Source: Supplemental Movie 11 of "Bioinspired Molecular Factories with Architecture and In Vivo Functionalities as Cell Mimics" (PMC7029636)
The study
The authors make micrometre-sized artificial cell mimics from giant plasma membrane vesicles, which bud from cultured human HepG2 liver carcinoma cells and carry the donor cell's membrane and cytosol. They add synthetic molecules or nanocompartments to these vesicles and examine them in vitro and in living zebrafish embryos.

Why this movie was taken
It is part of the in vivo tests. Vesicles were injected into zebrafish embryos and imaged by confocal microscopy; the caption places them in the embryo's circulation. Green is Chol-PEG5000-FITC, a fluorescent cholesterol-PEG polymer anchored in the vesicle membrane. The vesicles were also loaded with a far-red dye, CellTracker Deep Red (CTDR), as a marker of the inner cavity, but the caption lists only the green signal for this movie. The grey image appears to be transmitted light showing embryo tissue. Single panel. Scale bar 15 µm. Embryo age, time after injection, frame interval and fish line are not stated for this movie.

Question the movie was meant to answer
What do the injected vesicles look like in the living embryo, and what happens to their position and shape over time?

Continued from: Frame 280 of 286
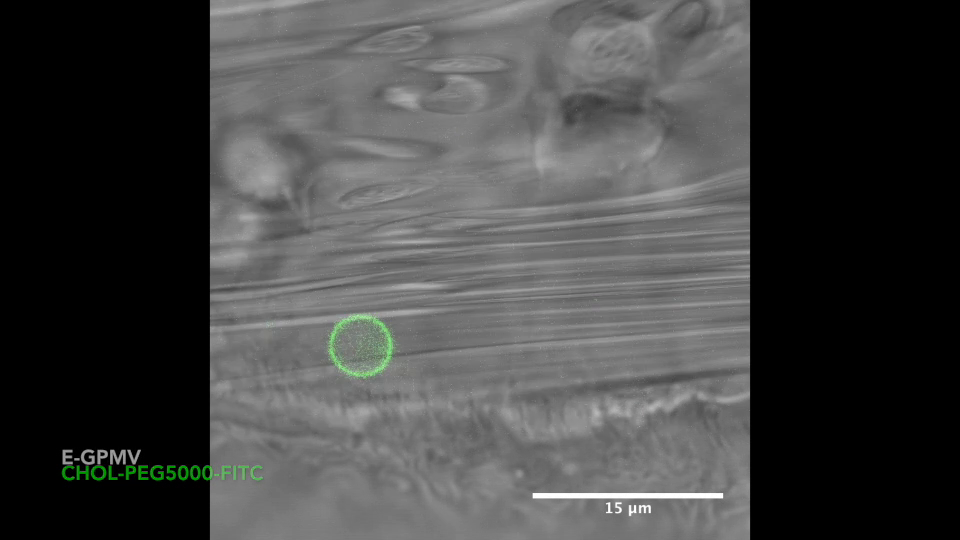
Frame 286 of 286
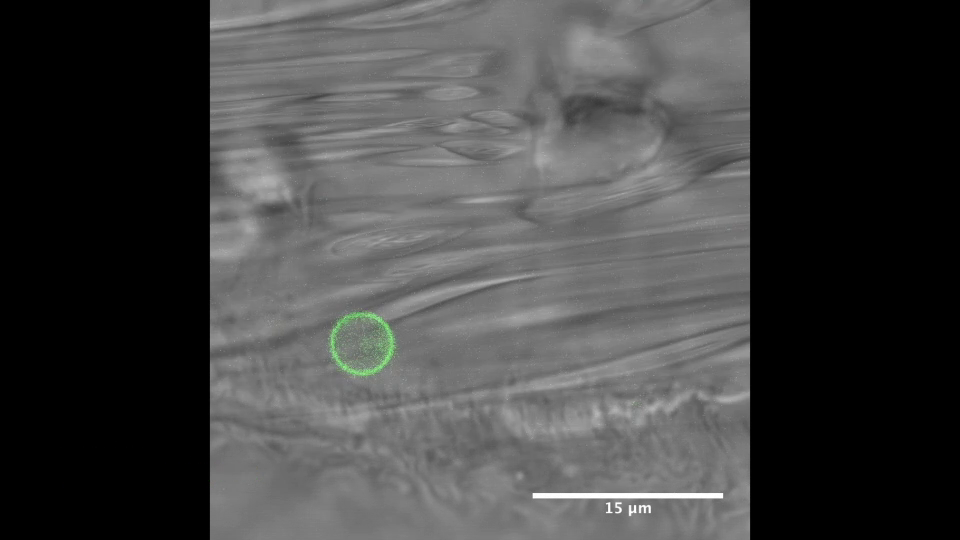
The vesicle ends the movie still anchored in flowing blood, as its lane switches once more from thin streaks to broader, slanted profiles. Blood between the stationary clusters now shows more streaks and lens-shaped cells, the same reversal that fits a heartbeat sampled at different phases. A curved band meets the vesicle's upper edge, probably a blood cell passing close by, yet the polymer rim remains round, closed and about 5 µm across.

The large textured cell beside the upper cluster and the comma-shaped cell are gone, so neither was lastingly arrested. The vesicle's latest shift, about 0.2 µm away from the tissue edge, is the return stroke of its pulse-linked swing. Across the movie it moves perpendicular to the vessel as far as the tissue below, and at the same phase once the scan delay is allowed for. It also sways about 0.1 µm along the vessel, more than the tissue does. That combination is what a vesicle fixed to pulsing tissue by a slightly compliant contact would do.

Overall, the movie supports stable retention of an intact membrane under pulsatile flow, probably through adhesion to endothelium. It does not identify the adhesion molecules or the wall contact, and shows no visible engulfment. Later uptake and cargo retention remain untested here.

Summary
A giant plasma membrane vesicle is a closed, nucleus-free piece of HepG2 membrane around donor cytosol. Its shape depends mainly on membrane tension and osmotic balance, and its position in blood depends on drag against any attachment. Timing is given by frame, because the interval is unknown; each image is held for four or five frames, giving 67 distinct images.

At frame 1 one vesicle, about 5 µm across, carries Chol-PEG5000-FITC in an even, closed rim. From frame 6, the surrounding blood rearranges repeatedly while the vesicle stays put. Thin streaks fill its lane at frames 19 and 110, and broader profiles or recognisable cells replace them at other times, including frame 286. The streak pattern shifts steadily in phase down each image, as expected if one line-by-line scan covers about one and a half pulses. If this is the heartbeat, at a rate near the 162 beats per minute reported for wild-type embryos at 2 days (PMC10721208), the record spans roughly 100 beats and 40 seconds.

The vesicle stays within about 0.3 µm of its starting point. It swings about 0.2 µm with each change of flow phase, matching the pulsation of the tissue below across the vessel and swaying about 0.1 µm along it. Its rim remains round to frame 286, and no engulfment is visible. Adhesion to endothelium outside the focal plane is the likeliest explanation.

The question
The movie answers this partly. The injected vesicle looks like a smooth sphere with the polymer mostly at its membrane, and it keeps its shape and, apart from small pulse-linked swings, its position. Frames 1, 19, 110, 261 and 286 show the unchanged rim and place, while the blood around it differs in each. Frame 19 best shows streaks crossing its outline, and frame 110 shows distinct blood cells elsewhere in the same field.

The evidence covers one vesicle in one optical plane for what was probably less than a minute or so. The movie does not show how it arrived, what holds it, or whether it is later taken up. CTDR is not shown here; Supplementary Movie 13 shows CTDR filling a polymer-labelled vesicle in an embryo, but that may be a different vesicle.

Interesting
First, the vesicle stays fixed in flow although PEG usually reduces adhesion. HepG2 surface proteins may bind endothelium through gaps in the coating. I am confident it is held, because it moves with the pulsing tissue, but unsure how. Its extra sway along the vessel could report a compliant tether. Vary polymer density, strip surface proteins, and image z-stacks with a *kdrl* endothelial reporter.

Second, a small polymer-labelled patch persists about 8 µm from the vesicle's centre, without fading overall. It could be a wall-bound fragment, the edge of another vesicle, or polymer taken up by endothelium. Confidence is low; it may not come from this vesicle. A second membrane label, z-stacks and *stabilin-2* mutants would help separate these, since stabilin-2 mediates binding of some nanoparticles to scavenger endothelium in the zebrafish caudal vein (PMC9665412).

Third, blood passes around stationary rounded clusters, where cells change often and some appear folded (frames 220 and 279). If this is a venous plexus, the larger cluster, roughly 10 µm wide, is too big for a typical transluminal pillar (about 1.7 µm) and closer to an intercapillary mesh (over 4 µm; PMC10706262); adherent leukocytes are also possible. Confidence is moderate that they obstruct flow, low on identity. Endothelial and leukocyte reporters with fast imaging would test this and show whether they shelter the vesicle from shear.

